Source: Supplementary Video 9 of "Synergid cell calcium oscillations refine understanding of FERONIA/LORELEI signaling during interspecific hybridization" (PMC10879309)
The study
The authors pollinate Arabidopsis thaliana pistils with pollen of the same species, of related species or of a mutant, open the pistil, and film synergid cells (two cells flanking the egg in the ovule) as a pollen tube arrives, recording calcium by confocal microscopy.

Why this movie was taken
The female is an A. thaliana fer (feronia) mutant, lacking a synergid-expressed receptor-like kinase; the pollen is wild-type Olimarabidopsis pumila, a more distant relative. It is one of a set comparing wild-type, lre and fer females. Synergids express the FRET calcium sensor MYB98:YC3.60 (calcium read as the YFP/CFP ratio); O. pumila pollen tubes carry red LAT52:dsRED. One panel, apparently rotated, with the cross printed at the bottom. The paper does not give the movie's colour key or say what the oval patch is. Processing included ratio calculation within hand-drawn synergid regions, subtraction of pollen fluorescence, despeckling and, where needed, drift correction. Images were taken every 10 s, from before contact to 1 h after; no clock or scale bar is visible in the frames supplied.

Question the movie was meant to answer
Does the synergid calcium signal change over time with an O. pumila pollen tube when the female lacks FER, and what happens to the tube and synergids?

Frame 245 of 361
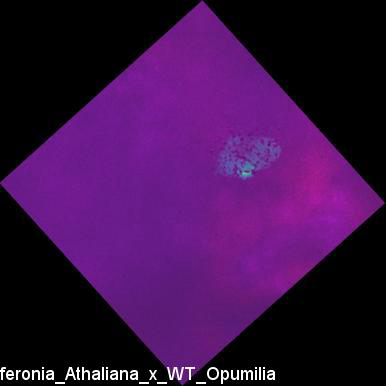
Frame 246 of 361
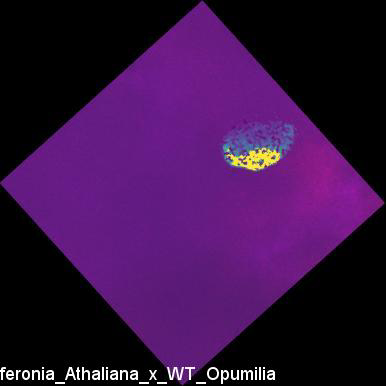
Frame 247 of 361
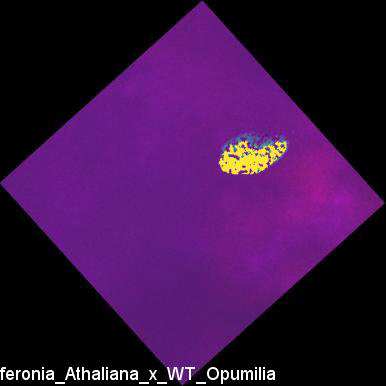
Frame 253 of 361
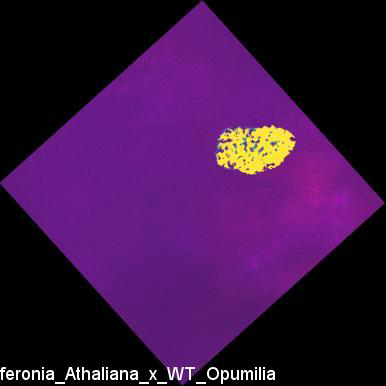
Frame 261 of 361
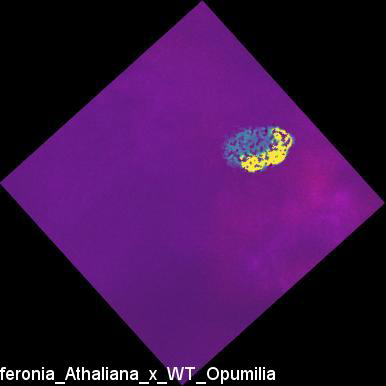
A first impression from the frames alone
A fer synergid pair shows one prolonged, cell-wide YC3.60 excursion with a foreign tube nearby. Seen: a flank hotspot becomes a saturated band, then fills almost the whole region, stays near the display maximum for about two minutes and clears. No other event in the hour comes close in size or duration. Known: fer synergids fail to make the normal calcium signature with same-species tubes. Inference: O. pumila contact or damage may evoke a large calcium load without FER, by delayed overload, store emptying or membrane failure. Saturation hides the true level and any oscillation. Falling CFP, or dsRED leaking into the YFP channel, could mimic the rise.

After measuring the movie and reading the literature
One late calcium rise during a tissue jolt
In one filmed pair of egg-helper cells lacking the FERONIA receptor, the calcium signal rose once for about three minutes around a tissue jerk; the paper already plots this rise, and its cause is untested.

The decisive tests could not be run: raw YFP and CFP, unpollinated fer ovules and the other nine fer x O. pumila recordings were not available. What follows is one event in one movie.

Synergids lacking FERONIA normally fail to produce the repeated calcium pulses a pollen tube evokes. In this fer ovule with an O. pumila tube, small transients fade over the first 25 minutes; then one long event occurs. It starts at frame 245 as a spot on the tube-side flank, fills most of the measured region and is gone by about frame 266. It stays above half its height for 14 frames, about 2.3 minutes. The next largest saturated event is two frames long and under half its saturated area, although weaker brightening early in the movie covered more area.

Its apparent strength is a display effect. Fig. 3C plots this event: ratios of about 0.21 and 0.12 in the two synergids, below the highest wild-type oscillation with the same pollen. Smaller peaks confirm the match. The trace was shown as the median replicate and the cross described as attenuated; I found no comment on the plateau.

A prolonged rise is not special to fer: the wild-type x O. pumila movie shows a late partial one as its synergids become indented, and fer x A. lyrata a rim-limited one early. The cell-wide form was seen in 0 of 5 other movies opened.

What the first reader missed is a jolt. At frame 246 the tissue beside the synergids moves about 10 pixels and springs back one frame later, the largest change in that window in the hour. The synergid patch moves with it. A mechanical trigger is my leading single cause, at about 35%, but the counts weaken it. Of about ten jolt episodes only one coincides with the flood; jolt size and calcium rise are uncorrelated; a faint spot precedes the jolt by one frame; and neither prolonged rise in other movies falls on a top-ten jolt. Slip of the sample cannot be told from push by the tube.

A focus or channel artefact (20%) is disfavoured because the field stays dim while the ratio recovers, but cannot be excluded. Tube burst (15%) is disfavoured because the ratio recovers and the authors saw no burst, though small local red increases near the patch are unexplained. A transient unrelated to the jolt remains at 30%.

So a prolonged rise in a fer pair is seen; that foreign-tube contact or damage caused it cannot be told. The ten-trace supplementary figure, not supplied, would show how often it happens.

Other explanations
1. Spontaneous, delayed or tube-evoked transient unrelated to the jolt (about 30%). For: smaller transients without jolts occur in this movie; the Results describe occasional transients in fer x myb and lre x myb. Against: much longer than the earlier ones; the jolt coincidence. Contact itself as the cause is untested; the rise is about 41 min after it. 
2. Ratio artefact from focus change, falling CFP or dsRED bleed (about 20%). For: field dimming and motion at 246. Against: dimming persists while the ratio recovers (tube-box red 130.2 at 248, 129.0 at 268); the spot at 245 precedes the dimming; it spreads as a front; pollen signal was subtracted. Untestable without raw channels. 
3. Tube discharge or membrane failure (about 15%). For: wild-type synergids show a terminal rise at burst; red steps down at 246; few transients afterwards (295, 304); the red difference images show small local increases just below and to the right of the patch after the event, which tissue shift could also give. Against: the dimming is field-wide; the ratio recovers; the speckled patch persists to frame 361; the authors saw no burst in any interspecific cross. 
Store emptying or delayed overload: not testable here.

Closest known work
PMC10879309 (opened; source paper) is the nearest: the same event is plotted in Fig. 3C. Left as new: only the coincidence with a tissue jolt, in 1 event. PMC8976062 (passages opened): cites that FER and LRE are needed for synergid calcium oscillations; no fer calcium imaging in the passages returned. PMC11169409 (passages opened): gametophytic FER in tube guidance; no synergid calcium event in the passages returned. By citation only: Ngo et al. 2014 (fer and lre synergids lack oscillations), Denninger et al. 2014 (PMC4143946, not available), Shih et al. 2014 (FER needed for mechanically induced calcium oscillations in roots). PMC4412406 and PMC4792959: search result only; tube overgrowth, no calcium in the openings shown.

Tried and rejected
Phase correlation gave near-zero shifts throughout, probably locked to fixed pattern; replaced by template matching with a synthetic-shift control. G>60 is useless where a bright background is overlaid (lre x O. pumila, fer x A. thaliana). The fer x A. lyrata ROI failed (it took in most of the field and frame 263 is nearly blank), so that movie was judged by eye. Texture segmentation of the patch was unstable in saturated frames, so no shape or area change is claimed. The main-movie jolt ranking in a check covered 2% of the field and is not used. Whole-field versus local movement is unresolved because the left of the field has little texture. A general jolt-calcium link was tested and not found.

